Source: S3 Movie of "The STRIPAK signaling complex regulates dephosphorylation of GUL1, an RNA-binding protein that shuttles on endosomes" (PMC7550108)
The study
The authors compare protein phosphorylation in wild type and STRIPAK deletion mutants of Sordaria macrospora, then study GUL1 using deletion and phosphorylation-site mutants, and live fluorescence imaging of tagged GUL1 in hyphae.

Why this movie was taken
It is the drug-treated recording in a set of live-imaging movies of GUL1 and other tagged proteins. The strain lacks its own gul1 gene and expresses GUL1 fused to GFP from a constitutive promoter. According to the methods, hyphae were incubated with 50 µM benomyl, a microtubule inhibitor, for ten minutes at room temperature. Single greyscale panel, labelled "GUL1-GFP with Benomyl"; brightness is GFP fluorescence, excited at 488 nm and viewed with a 63x objective. Exposure 150 ms, 150 frames; the printed clock is in seconds and runs from 0 to about 22 s. Scale bar 10 µm. The untreated recording is not shown in this file.

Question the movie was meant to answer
How is the GUL1-GFP signal distributed in hyphae treated with benomyl, and what, if anything, does it do over time?

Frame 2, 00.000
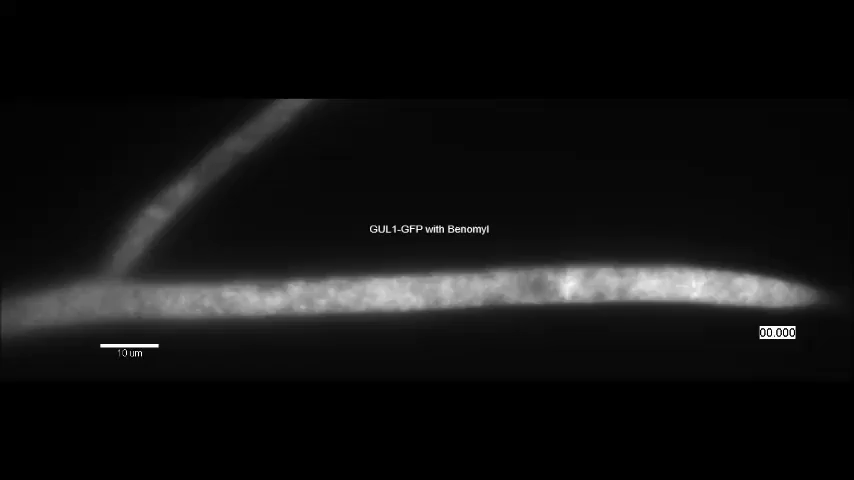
The main cell is a growing-type *Sordaria* hypha: a tube about 6-7 µm wide that tapers to an apex, with a thinner hypha lying against or branching from its older part. Such cells extend at the tip, so cell-wall enzymes, membrane and probably selected mRNAs must be carried over long distances. Motors on microtubules do much of that work, and cytoplasmic flow adds to it. GUL1 belongs to the Ssd1 family of RNA-binding proteins, which bind and regulate mRNAs, many of them for cell-wall proteins. In *Neurospora*, GUL-1 aggregates move in a microtubule-dependent way, and in *Ustilago* mRNAs ride on endosomes. Benomyl binds β-tubulin and blocks microtubule assembly, so the experiment asks whether GUL1 still moves and how it is distributed without that track.

After the treatment, GUL1-GFP fills the cytoplasm almost to the apex in a mottled pattern, with a few small, intense patches in the front third. The darker gaps are probably organelles such as nuclei or vacuoles that exclude the protein. The constitutive promoter may add to the diffuse pool, and the dimmer older part and side hypha look blurred, so their lower signal may be partly a matter of focus. One frame cannot show whether anything moves, nor that the microtubules are gone.

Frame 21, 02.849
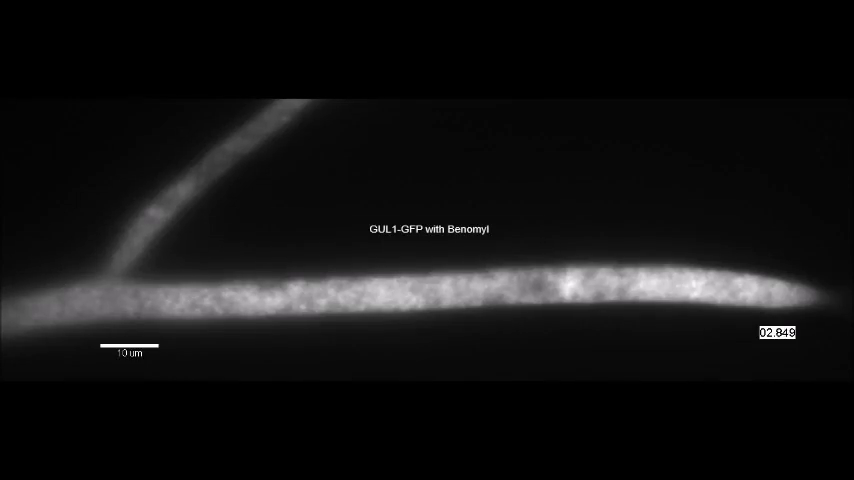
The hypha's cytoplasm is nearly stationary over these 2.8 s. The dark, GUL1-poor region and the intense GUL1-GFP patch beside it toward the tip keep their positions, as does the mottling along the tube and the brighter patch in the side hypha. The patches near the apex look slightly softer, but none travels.

This is unlike GUL1 without the drug. In the companion untreated recording, bright GUL1-GFP particles run both ways along the hypha, the longest at about 2.5 µm/s, so similar cargo here would have shifted about 7 µm by now. Bulk cytoplasmic flow would have carried the whole pattern along, and that is not seen either. The stillness fits loss of microtubule tracks: in *Ustilago*, benomyl likewise stops endosomes that carry mRNA-binding proteins (PMC4466420). The larger patches are probably held by crowded cytoplasm or organelles. Particles much fainter than those in the untreated hypha could still move unseen within the strong diffuse signal, and one hypha per condition cannot exclude a generally slowed cell. The apex does not visibly advance, though a few seconds is too short to say growth has stopped.

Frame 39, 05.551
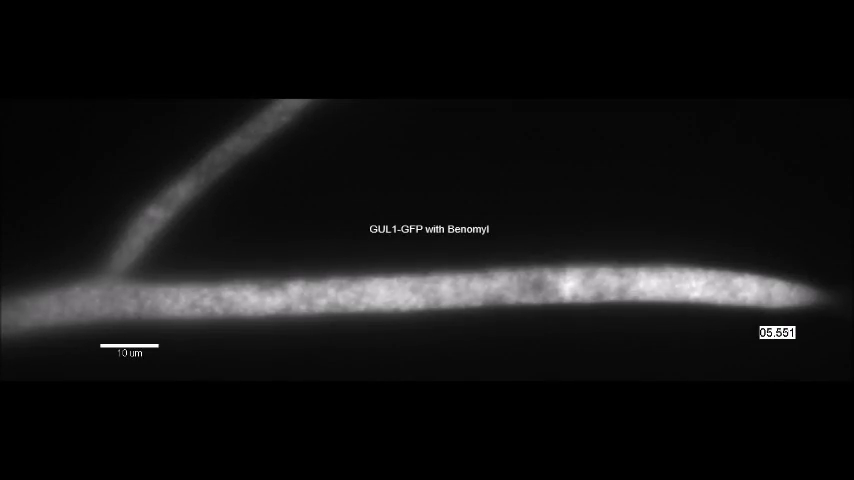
The hypha's cytoplasm stays put for a second interval, with no visible directed transport or bulk flow. The GUL1-poor region, its intense neighbour and the coarse mottling keep their places. The one local change is about 20 µm behind the apex, where a small, sharp GUL1-GFP streak loses roughly half its contrast without moving. GUL1 may be leaving a small assembly or bleaching there, but the streak is so fine that video compression could also make and erase it.

The persistence of everything else says something about the pattern itself. A freely diffusing GFP fusion should even out micrometre-scale differences within seconds, so the mottling is probably maintained by organelles that exclude GUL1, or by GUL1 bound in large, slow complexes with RNA. These would have to be nearly immobile themselves.

The apex also shows no clear advance. Vigorous *Sordaria* colonies extend by a few centimetres a day, roughly 0.3 µm/s, so a leading hypha at that rate would have gained nearly 2 µm since the start. This tip is therefore probably slow or paused, perhaps because of benomyl, but mounting or illumination could also do this.

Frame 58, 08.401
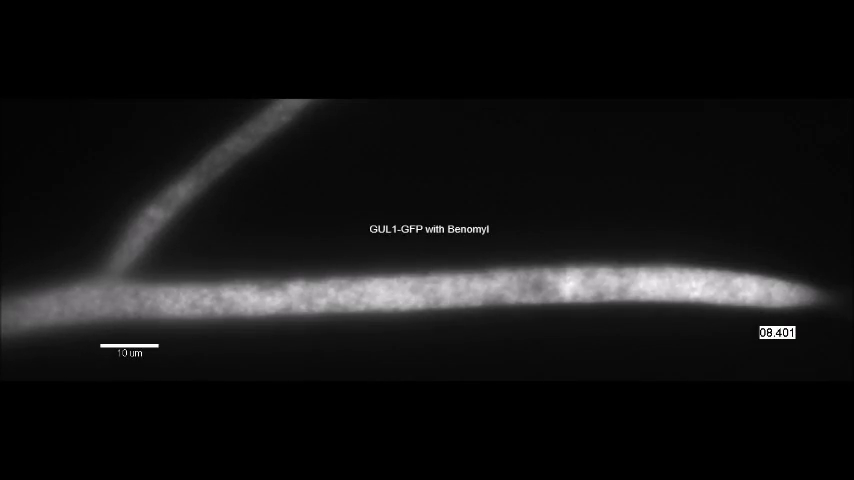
The hypha shows no visible transport or flow for a third interval. The GUL1-poor region and its bright neighbour keep their positions, and the larger GUL1-GFP patches in the front third hold their arrangement without any travelling, splitting or merging. The small sharp streak nearer the apex goes on fading in place, with only about a third of its starting contrast left. Since the fine mottling around it stays about as crisp as before, loss of focus alone does not explain this; local bleaching, loss of GUL1 or compression could.

Patches that stay in register for over 8 s are hard to reconcile with continuous motor transport of the visible GUL1 pool. They also show little of the random jostling expected of small free particles, so these structures are probably large, or confined by organelles and crowded cytoplasm. Stationary patches need not contain stationary molecules, though: GUL1 could exchange between them and the diffuse pool without changing the pattern, which photobleaching recovery could test.

The apex still has not visibly advanced, where growth at 0.3 µm/s would have added about 2.5 µm by now. That strengthens the case for a slow or paused tip without identifying its cause.

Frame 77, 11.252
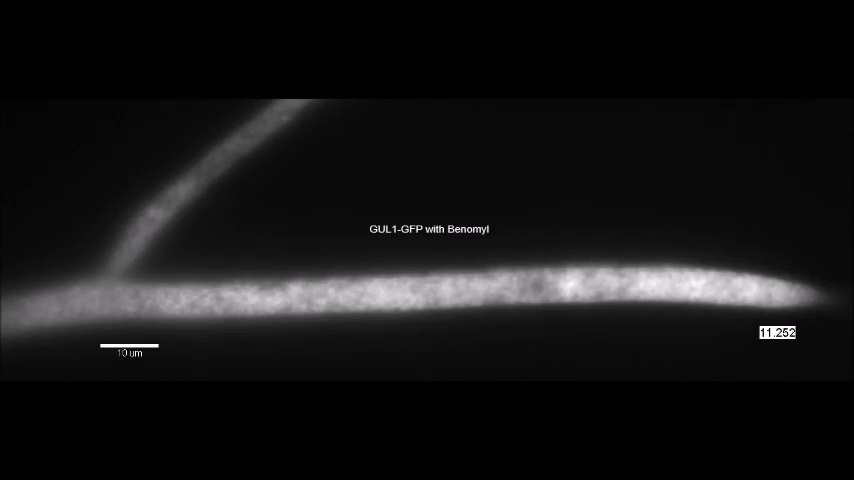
The hypha again shows no visible long-range GUL1 transport or cytoplasmic flow. The GUL1-poor region and its bright neighbour remain in place, and so do the larger patches behind the apex. The mottling between them also keeps its pattern, so neither GUL1 complexes nor the organelles that exclude them visibly jostle. Its contrast has fallen slightly along the whole tube, which is more likely bleaching or a small focus change than movement of GUL1.

Benomyl targets tubulin, so actin cables and myosin should not be directly affected. In other fungi, myosin-5 carries vesicles near the tip, yet no visible GUL1 patch here makes such a run. Any remaining actin-based transport is therefore not visibly moving the larger patches, though it could carry cargo without GUL1 or particles too faint to resolve. The apex still shows no clear advance.

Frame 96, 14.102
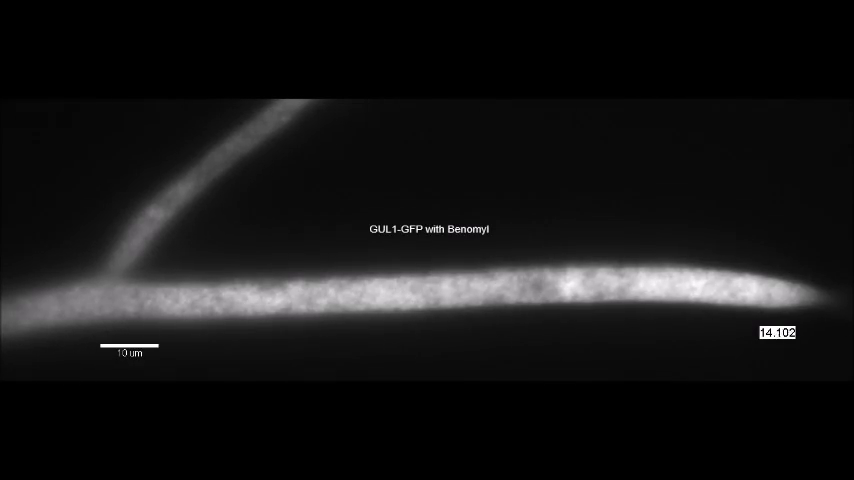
The hypha shows no visible long-range GUL1 transport, flow or tip advance over this interval. The GUL1-poor region and its bright neighbour keep their places, and the larger patches behind the apex stay in register. The small sharp streak nearer the apex is no longer distinct from the cytoplasm around it; it has faded where it was, with nothing seen leaving.

The pattern also shows that GUL1 is not visibly gathering into new granules. In yeast, the related protein Ssd1 directs its mRNAs into P-bodies and stress granules (PMC8552689), but no new bright spots appear here and the diffuse pool does not visibly drain into existing patches. Any such response to the drug could have happened during the ten-minute treatment, or involve granules too small to resolve.

The cell keeps its tapered outline and GUL1-filled cytoplasm, with no sign of bursting or leakage. Gross lysis is therefore an unlikely reason for the stillness, although an intact outline does not prove normal metabolism.

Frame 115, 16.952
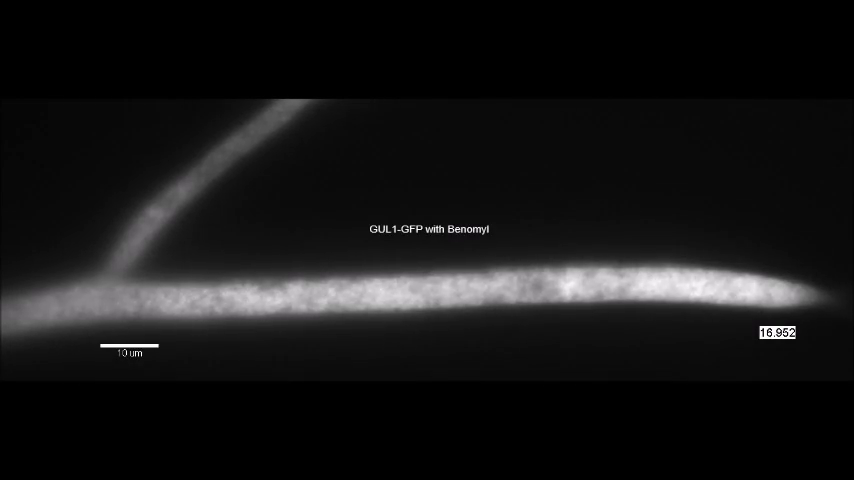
The hypha again shows no visible directed GUL1 transport, flow or tip advance, and the stillness extends to its older part. Near the junction with the side hypha, the coarse mottling keeps its place, while the finest grains vary without a consistent direction. The brighter GUL1-GFP patch in the side hypha also stays where it was, and no patch passes the junction along either tube. Blur here could hide small particles.

The lack of flow may say something separate from the lack of transport. In *Neurospora*, bulk flow of cytoplasm toward growing tips is driven largely by small pressure differences, not by motors on microtubules. Losing microtubules would therefore not directly explain its absence. Probably this hypha has little pressure-driven flow because growth has paused, or because septal pores behind it are plugged, neither of which is visible here. The stillness may thus combine a direct benomyl effect on tracks with a more general slowing of the cell.

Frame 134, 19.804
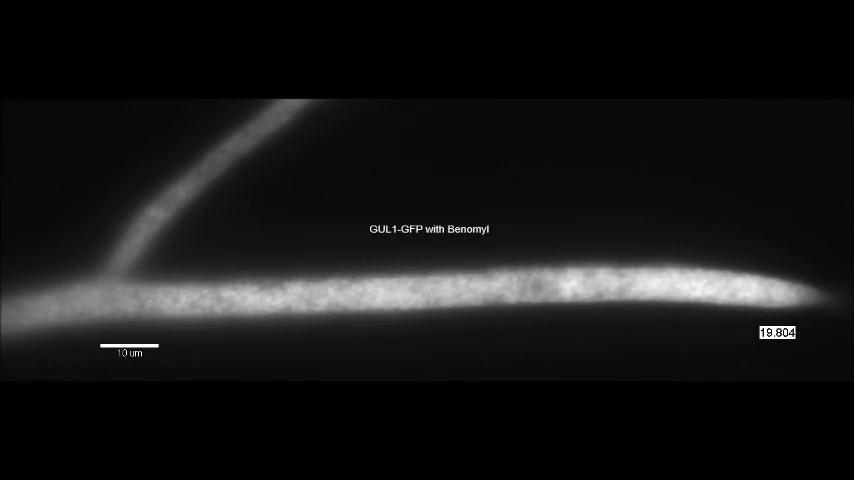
The hypha shows no visible directed GUL1 transport, flow or tip advance as the recording nears 20 s. Growth at 0.3 µm/s would by now have added about 6 µm, nearly one hyphal width, so a slow or paused tip is well supported. Benomyl need not be the reason: the tip in the companion untreated recording gains only about half a micrometre in 22 s, so hyphae imaged this way may grow slowly even without the drug.

The GUL1-poor region stays in place, but its bright neighbour now exceeds the cytoplasm on its tipward side by only about half as much as at the start, without shifting. The GUL1-poor region itself stands out less too, and the mottling softens along the whole hypha. Bleaching or a focus change could cause the general softening; the larger loss in the patch leaves room for GUL1 moving out into the diffuse pool.

If the dark region is a nucleus or large vacuole, its immobility could also reflect benomyl, because in other filamentous fungi microtubules and dynein help move and position nuclei. A nuclear marker would test its identity, and a microtubule marker would help separate loss of tracks from general slowing of the cell.

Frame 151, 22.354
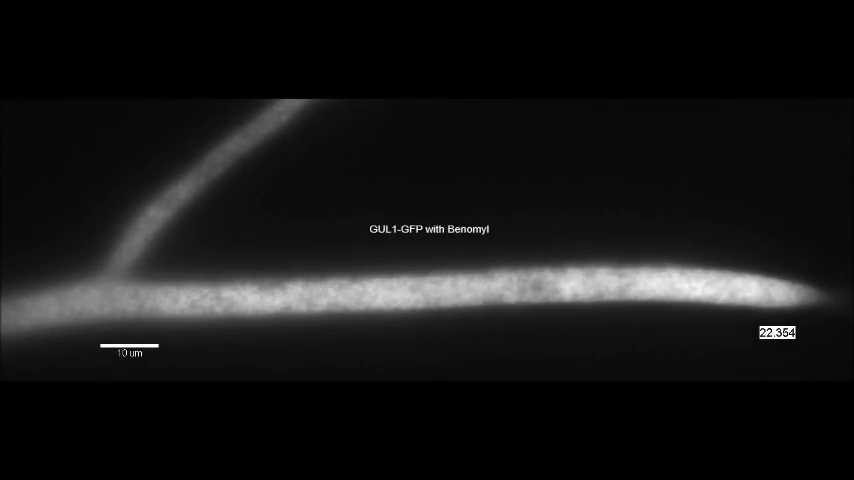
The hypha ends the recording with GUL1-GFP still spread through the cytoplasm almost to the apex and no visible directed transport, flow or tip advance. The GUL1-poor region keeps its place, and the larger features behind the apex hold their arrangement. What has changed is contrast: the patch beside the GUL1-poor region now exceeds the cytoplasm on its tipward side by only about two fifths of its starting difference, against a loss of about a quarter in the mottling as a whole.

GUL1 neither drains from the apical cytoplasm nor piles up there during these 22 s. Keeping it near the tip may not need ongoing microtubule transport. A protein diffusing at about 1 µm²/s would spread some 35 µm in the ten-minute treatment, and new GUL1 could also be made locally. The distribution could equally have been set before the drug acted.

For the movie's question, the visible GUL1 pool is mottled, widespread and immobile after benomyl. In the companion untreated recording of the same length, many bright GUL1-GFP particles shuttle both ways, mostly more than about 28 µm behind the tip; the matching older stretch here has none. That supports microtubule-dependent movement, although each condition is one hypha, the untreated one is only about half as wide, and faint particles within the strong diffuse signal could still escape detection.

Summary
GUL1, an Ssd1-family RNA-binding protein, probably helps control mRNAs needed for growth at the hyphal tip. In *Neurospora*, its relative undergoes microtubule-dependent trafficking (PMC10512220), along the tracks benomyl should remove. Here GUL1-GFP fills the cytoplasm of a benomyl-treated hypha almost to the apex, and a side hypha more dimly. From 0 to 22.4 s, the coarse mottling and a GUL1-poor region about 47 µm behind the tip keep their places, with no visible directed transport or cytoplasmic flow. The apex does not visibly advance.

The companion untreated GUL1-GFP recording behaves differently: bright particles shuttle both ways, the longest run at about 2.5 µm/s. The treated hypha has no such tracks. Its visible changes are in contrast. A small sharp streak about 20 µm behind the apex loses half its contrast by 5.6 s and is indistinct by 14 s. The patch beside the GUL1-poor region fades relative to its surroundings, mostly in the second half, while the mottling softens everywhere. Neither feature travels. The stillness fits lost tracks, but a generally slowed cell remains possible.

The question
After benomyl, GUL1-GFP is widespread and mottled, reaching almost to the apex, with only a few intense patches early on. The signal shows no directed movement in any part of the hypha; its main change is fading contrast, strongest in those patches. The movie answers the descriptive question well for anything as bright against its surroundings as the moving particles in the untreated hypha, which would have been obvious here. Fainter particles could still move unseen within the diffuse signal. Compared with the untreated recording, the result supports benomyl stopping GUL1 shuttling, as it stops mRNA-carrying endosomes in *Ustilago* (PMC4466420). It rests on one hypha per condition, the untreated one only about half as wide, with no solvent control or microtubule marker shown.

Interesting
1. The GUL1-GFP patch beside the GUL1-poor region fades in place, its excess over the cytoplasm on its tipward side falling by about 60%, while the mottling as a whole loses about a quarter of its contrast. GUL1 might leave a granule for the diffuse pool, but bleaching, focus or display scaling could do much of this, since the recording's brightness drifts upward. The relative fading is clear; confidence in release is low. Photobleaching recovery, z-stacks and a stable reference protein would help.

2. The GUL1-poor region persists at the same place, about 5 µm long with a darker core of 2-3 µm. It may be a large vacuole or grouped nuclei, held still by lost microtubules or a quiet cytoplasm. In the companion recording with a histone marker, nuclei recur along the hypha and coincide with only slightly lower GUL1, so a single much darker region may be a vacuole. Persistence is well supported; identity is not. Nuclear and vacuolar markers, with and without benomyl, would test this.

3. The apex stays tapered and GUL1-filled without visible growth, although 0.3 µm/s would have added nearly 7 µm. The untreated tip gained only about half a micrometre in the same time, so much of the slowness may come from imaging conditions and not from the drug. GUL1 retention near the tip may need no ongoing transport. Confidence is high for no visible advance, low for cause. Imaging the same hypha before, during and after drug washout, with solvent controls and a benomyl-resistant tubulin strain, would separate these possibilities.

